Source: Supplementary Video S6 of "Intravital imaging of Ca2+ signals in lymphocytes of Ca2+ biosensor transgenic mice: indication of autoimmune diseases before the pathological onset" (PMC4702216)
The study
The authors made mice that carry the FRET calcium indicator YC3.60, switched on by Cre in chosen cell types, and used them to film calcium signals in immune cells inside living animals under different immune conditions.

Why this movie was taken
It shows the spleen of a non-immunized YC3.60flox/CD19-Cre mouse, as the comparison for immunized mice. CD19-Cre restricts the indicator to B cells, so other cells are not labelled. The mouse is anaesthetised and the spleen is exteriorised and kept at 37 °C. Single panel, confocal microscopy. Colour is the YFP/CFP ratio (excitation 458 nm) on a rainbow scale of relative calcium; a higher ratio means higher calcium. No colour bar is shown; usually blue is low and red is high, but this is not stated for this movie. One image every 2 s for about 5 min (149 frames); the printed clock runs from 00 to 04:57 (min:s). Scale bar 25 µm. The living tissue may shift.

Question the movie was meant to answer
What are the calcium levels in spleen B cells of a non-immunized mouse, and do they change over about 5 min?

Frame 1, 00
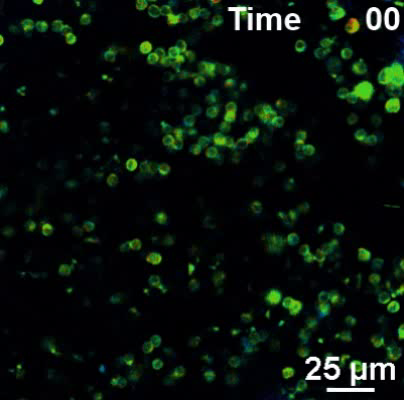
These are B lymphocytes at rest in a living spleen, most of them holding cytosolic calcium within a narrow, fairly low-to-middle range. Only CD19-lineage cells carry YC3.60, so the dark areas between them probably hold unlabelled T cells, macrophages, stroma and blood spaces. Many cells appear as rings about 6–7 µm across, as expected for small lymphocytes, whose large nucleus leaves a thin rim of cytoplasm where the indicator sits. They lie in loose clusters and as scattered single cells; follicle and red pulp cannot be told apart from this label alone.

A B cell keeps calcium low by pumping it out of the cell and into the ER. Antigen binding to its receptor activates PLCγ2, and IP3 then releases ER calcium and opens store-operated entry through STIM and Orai. Calcium binding folds YC3.60 and raises its YFP/CFP ratio. With no immunization, the movie tests how much of this signalling occurs at baseline.

Ratios already differ between cells: one near the upper right edge is clearly higher than its neighbours, and several others have higher-ratio patches. A few larger, very bright bodies have ordinary ratios, so they probably reflect more indicator or overlapping cells rather than more calcium. One frame cannot separate a brief spike from a steady elevation.

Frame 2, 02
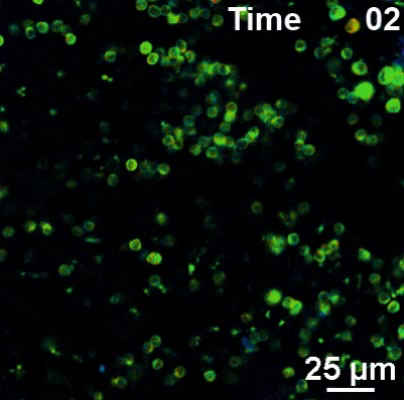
The B cells hold their calcium nearly steady over these 2 s. Most keep the same low-to-middle ratio, and no rise spreads from cell to cell, so there is no sign of a shared stimulus reaching the population. The high-ratio cell near the upper right edge is still high. Its calcium elevation therefore lasts at least 2 s, but that is still too short to tell a transient from a sustained plateau or a damaged cell that can no longer pump calcium out.

In the lower right cluster, a short chain of cells looks brighter and slightly higher in ratio. A blurred neighbour sharpens at the same time, so a small focus shift probably explains much of this; real signalling there would need to persist or grow. Other cells show small rim-level ratio changes in both directions, no larger than frame-to-frame noise in such a thin layer of cytoplasm. Most cells also stay in place, which makes it possible to follow individual cells.

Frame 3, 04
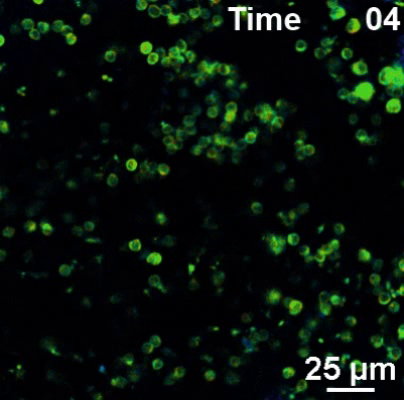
The high-ratio B cell near the upper right edge has come down: within 2 s, most of its cytoplasm drops close to the ratio of its neighbours, leaving a slightly higher rim on one side. Its calcium was therefore probably in a brief rise, high for at least 2 s, and not on a plateau. A fall this fast suggests that release or entry stopped while plasma-membrane and ER pumps cleared the cytosol. It also makes a damaged, leaking cell unlikely. The trigger is unknown; it could be weak tonic receptor signalling or a chemokine.

The lower-right chain stays within its frame-to-frame scatter, so its earlier slight rise has not grown into a signal. At the upper left, a ring-shaped B cell beneath a small group has shifted by about 2–3 µm since 02, while cells farther along the group stay put. That is local cell displacement and cannot be whole-tissue drift. A bright cell at the lower right dims, which does fit movement through focus. The rest of the population stays near baseline, with no coordinated response.

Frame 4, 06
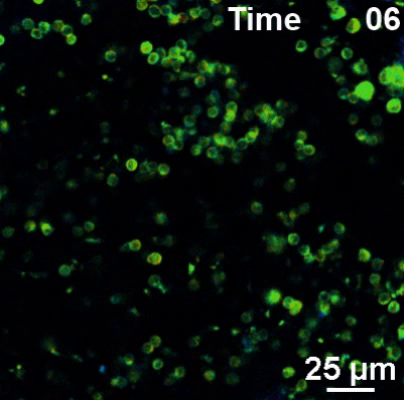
The B cells stay near their resting calcium level, apart from one new single-cell rise. In the cluster along the upper edge, a faint ring-shaped B cell pressed against a bright body goes from an ordinary to a clearly high ratio within 2 s, well beyond its usual scatter. Such an abrupt start fits release of ER calcium, perhaps after weak tonic receptor signalling. The bright body and the other touching cells do not follow, so the rise is cell-autonomous; how long it lasts cannot be told yet.

The cell near the upper right edge is almost unchanged from 04: far below its level at 00–02, though still a little above its neighbours. Pumps have therefore cleared most of the earlier rise without quite restoring rest. A bright cell left of centre shows some higher-ratio patches around its rim, but no more than the frame-to-frame noise of such a thin layer of cytoplasm.

Below and right of centre, a speckled clump dims while a rounded cell nearby brightens without a higher ratio. These opposite intensity changes fit tissue moving through focus, not calcium signalling.

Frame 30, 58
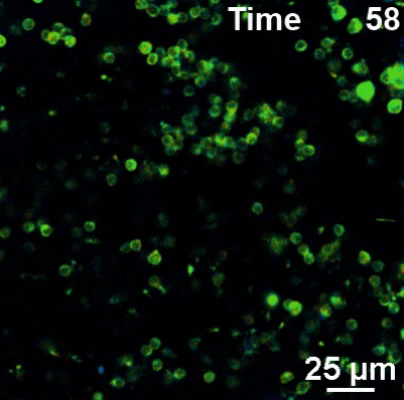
After nearly a minute, most B cells still hold calcium in the same low-to-middle range, but brief rises have come and gone in single cells. The cell near the upper right edge rises a second time, peaking at about 12, and is back near its neighbours by about 18. The same cell therefore released calcium twice, roughly 10 s apart. The ring-shaped cell along the upper edge stays high from 06, peaks at about 10 and fades by about 18. Neither holds a plateau; in isolated B cells, strong receptor crosslinking keeps calcium up for over 3 min [PMC8060033].

In the upper-left group, two B cells move steadily about 4–7 µm toward their companions, mostly between 06 and 40, at roughly 8–12 µm/min, and then stop against them. The companions stay put, so this is real cell movement, either crawling or rolling on adhesive contacts.

In the dark corridor toward the right, a thin streak about 10 µm long appears only in this frame, probably a labelled cell swept past by blood faster than the scan could draw it.

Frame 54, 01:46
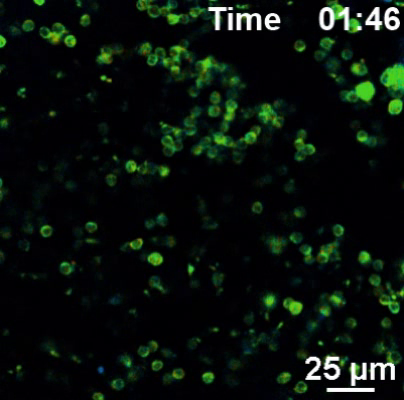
The B cells still hold calcium in the same low-to-middle range at 01:46, so the population has neither drifted upward nor begun responding together. This continued baseline fits clearance by pumps matching weak release and entry, with little antigen to drive receptor signalling. No cell shows a rise as clear as the two during the first 20 s. An isolated cell just right of centre is slightly higher than at 58, but within its ordinary scatter.

One B cell passes through the optical section without stopping. It appears as a round profile left of the speckled clump at 01:06, lies about 7 µm farther on at 01:08 and is gone by 01:10. At several µm per second this is far faster than lymphocyte crawling, so slow blood or plasma flow probably carried it. At the right edge, a bright cell slips out of the field between about 01:08 and 01:14.

Elsewhere clusters keep their members, and the packed upper-left group has settled without tightening further. The bright left-centre cell has lost its point and is round again, without a clear calcium change.

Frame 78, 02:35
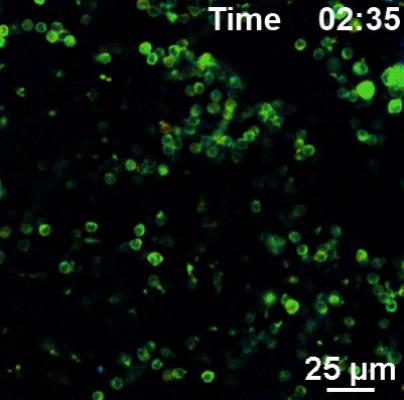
One B cell at the left edge of the central cluster now shows an abrupt calcium rise, for the second time. Its ratio was ordinary 2 s earlier. The same profile also rose sharply at 02:20 and fell most of the way within 2 s, so this is a repeated signal about 15 s apart and chance noise is a poor explanation. Short, repeated spikes fit brief release of ER calcium, perhaps after weak tonic receptor signalling or contact with an unlabelled cell. The touching B cells stay at baseline, so the signal is not being passed on. The isolated cell right of centre is near the common ratio, after at most a one-frame rise at about 01:54.

Left of centre, a round B cell has joined the formerly elongated one. A dim, blurred profile lay nearby until 02:24; by 02:27–02:31 it had shifted about 4 µm and sharpened into a bright ring beside its neighbour, where it stays. This abrupt arrival is probably a cell moving up into the section and lodging there, pushed by flow or making a quick step. It brings no calcium rise.

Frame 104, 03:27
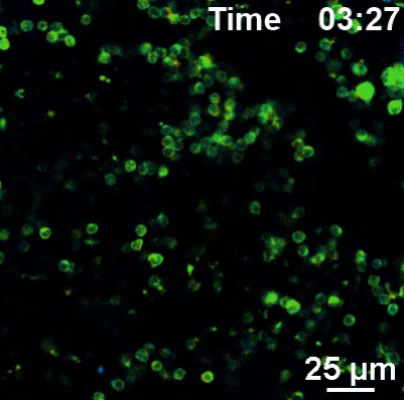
The B cells remain at their low-to-middle baseline while several, far apart, have brief rises. In the loose group right of centre, the ring-shaped B cell marked by the authors' arrow was at rest until 03:11. Its ratio jumps to its peak by 03:13, falls over about 8 s and is near its neighbours' by 03:23. A fast onset with slower decay in a cell that stays in place fits ER release followed by pumping. Weak tonic receptor signalling is a possible trigger; the adjacent cells do not follow.

Two others precede it. A cell near the large bright bodies at the upper right is high at 03:01–03:03. A separate round cell at the upper left rises at 03:07 and stays moderately raised until about 03:19. A bright body along the upper edge is raised unevenly from about 03:01. The central cluster's edge cell fell within about 4 s of 02:35 and remains visible at rest, so its calcium was cleared.

In the dark corridor, streaked profiles appear for one frame each at 02:43 and 03:17, the second about 24 µm long, as expected of cells carried by blood.

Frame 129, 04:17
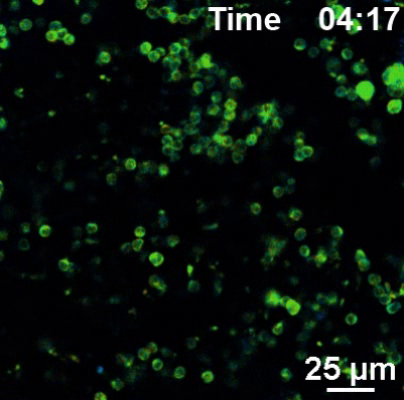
The strongest calcium rise of these 50 s comes from the round B cell that recently lodged left of centre, marked by a second arrow. It is at rest until 03:37, jumps within 2 s at 03:39, peaks near 03:43 and stays high to 03:47. By 03:49 most of the rise has gone, and it is at baseline by 03:55. The cell touching it stays near rest apart from one small one-frame patch, so the signal is cell-autonomous. About 10 s is long enough for some store-operated entry to follow ER release, but far short of a sustained receptor response.

The left-edge cell of the central cluster spikes again at 04:09, its highest yet, and is still slightly raised at 04:17. Its repeated spikes suggest an intermittent stimulus. The rest of the population remains low-to-middle.

At the right edge, the elongated shape is two overlapping B cells, a bright one with a dimmer ring beneath it, continuing the short chain. Flow is also seen: a bright profile shifts about 7 µm along the border between 03:57 and 03:59 and is gone, and a streak crosses the dark corridor at 04:03.

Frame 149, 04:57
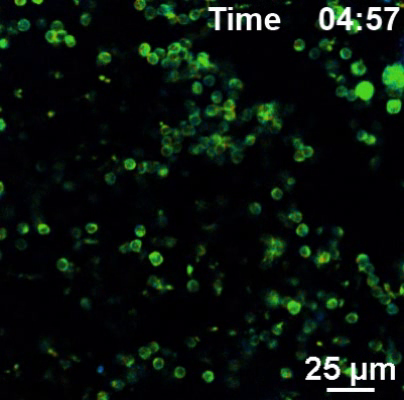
The B cells end the recording at the same low-to-middle calcium level at which they began, with no lasting rise during these last 40 s. The left-edge cell of the central cluster rises once more, modestly and for a single frame, at 04:47, so its intermittent signalling continues. Right of centre, a bright cell in the loose group has higher-ratio patches, but they wax and wane within seconds, as noise or small local calcium fluctuations could. This is the pattern expected when pumps quickly clear sparse, single-cell releases and little antigen engages the receptors.

At the right edge, the bright B cell and the dimmer ring beneath it have separated further and now line up with the chain. In the loose group, one faint B cell has become a brighter, clearer ring, and another ring above it has sharpened. Both stay so through the motion cycle without a matching ratio rise, favouring slow depth drift or slight crawling over calcium signalling. Thin streaks at 04:19 and 04:45, each in one frame, show that cells are still being carried along the dark corridor.

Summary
Resting splenic B cells hold cytosolic calcium low by pumping it out of the cell and into the ER. Receptor signalling raises it through IP3-driven ER release and store-operated entry, which YC3.60 reports as a higher ratio. From 00 to 04:57, nearly all of the roughly 130–140 visible B cells kept a similar low-to-middle ratio, with no shared rise and no spread between neighbours.

Seven cells had clear, brief rises. The cell near the upper right edge was high at 00–02 and again at 12. An upper-edge cell was high from 06 to about 16. One cell in the central cluster spiked at 02:20, 02:35 and 04:09, and weakly at 04:47. A cell near the upper right bodies was high at 03:01–03:03, and one at the upper left from 03:07 to about 03:19. The two arrowed cells rose at 03:13 and 03:39, each within 2 s, and were mostly back within about 10 s. Weak tonic receptor signalling is a possible cause; the movie does not report the trigger.

Most B cells stayed in place. A few slid a few µm in seconds to tens of seconds, and others were swept past, probably by blood.

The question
Calcium in these non-immunized spleen B cells is mostly low-to-middle and steady over about 5 min, with occasional single-cell rises of about 2–16 s. Stability is well supported: the population ratio only edged down slightly, which bleaching or depth drift could explain. Fluctuation is well supported by the arrowed cells, which stayed in place and recognisable through onset and decay, with neighbours at rest. These rises are far shorter than the response of over 3 min seen after strong receptor crosslinking in isolated B cells [PMC8060033].

Ionomycin in the same study's cell movie shifts this kind of colour scale upward, so the direction is secure, but without a calibration the absolute level is unknown. In the immunized-spleen movie, some cells stay high throughout, unlike any here. Its scale and 10 s interval may differ, so a firm comparison needs cell-by-cell traces on one scale.

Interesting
1. The dark corridor between the central cluster and the right-hand groups is probably a blood channel. At least seven bright streaks appear there for one frame each (00, 58, 02:43, 03:17, 04:03, 04:19, 04:45), typically about 10 µm long and together tracing its curved course. Elsewhere, single cells move about 7 µm in 2 s and vanish (01:06–01:08, 03:57–03:59). Other work shows cells moving fast in splenic sinuses and more slowly through red pulp [PMC10761324]. Confidence in flow is fairly high; in vessel type, low. Label plasma and endothelium and image faster.

2. One cell at the left edge of the central cluster spikes at least three times while its neighbours stay at rest. It could be repeatedly touching an antigen-bearing or stromal cell, or oscillating by itself. Confidence in repetition is good, in cause low. Label macrophages and stroma, and block receptor signalling with a BTK or Syk inhibitor.

3. A small body at the lower left keeps an unusually low ratio in every frame, without any spike. It could be a damaged indicator or an autofluorescent macrophage. Large filled bodies at the upper right, one about 10 µm across, keep a very steady ordinary ratio. They could be plasma cells, since large bright cells clustered in red pulp are likely plasma cells in other work [PMC10761324], though near-saturated display may hide a nuclear hollow. Persistence is certain, identity is not. Test with unlabelled mice, spectral imaging, z-stacks and CD138.

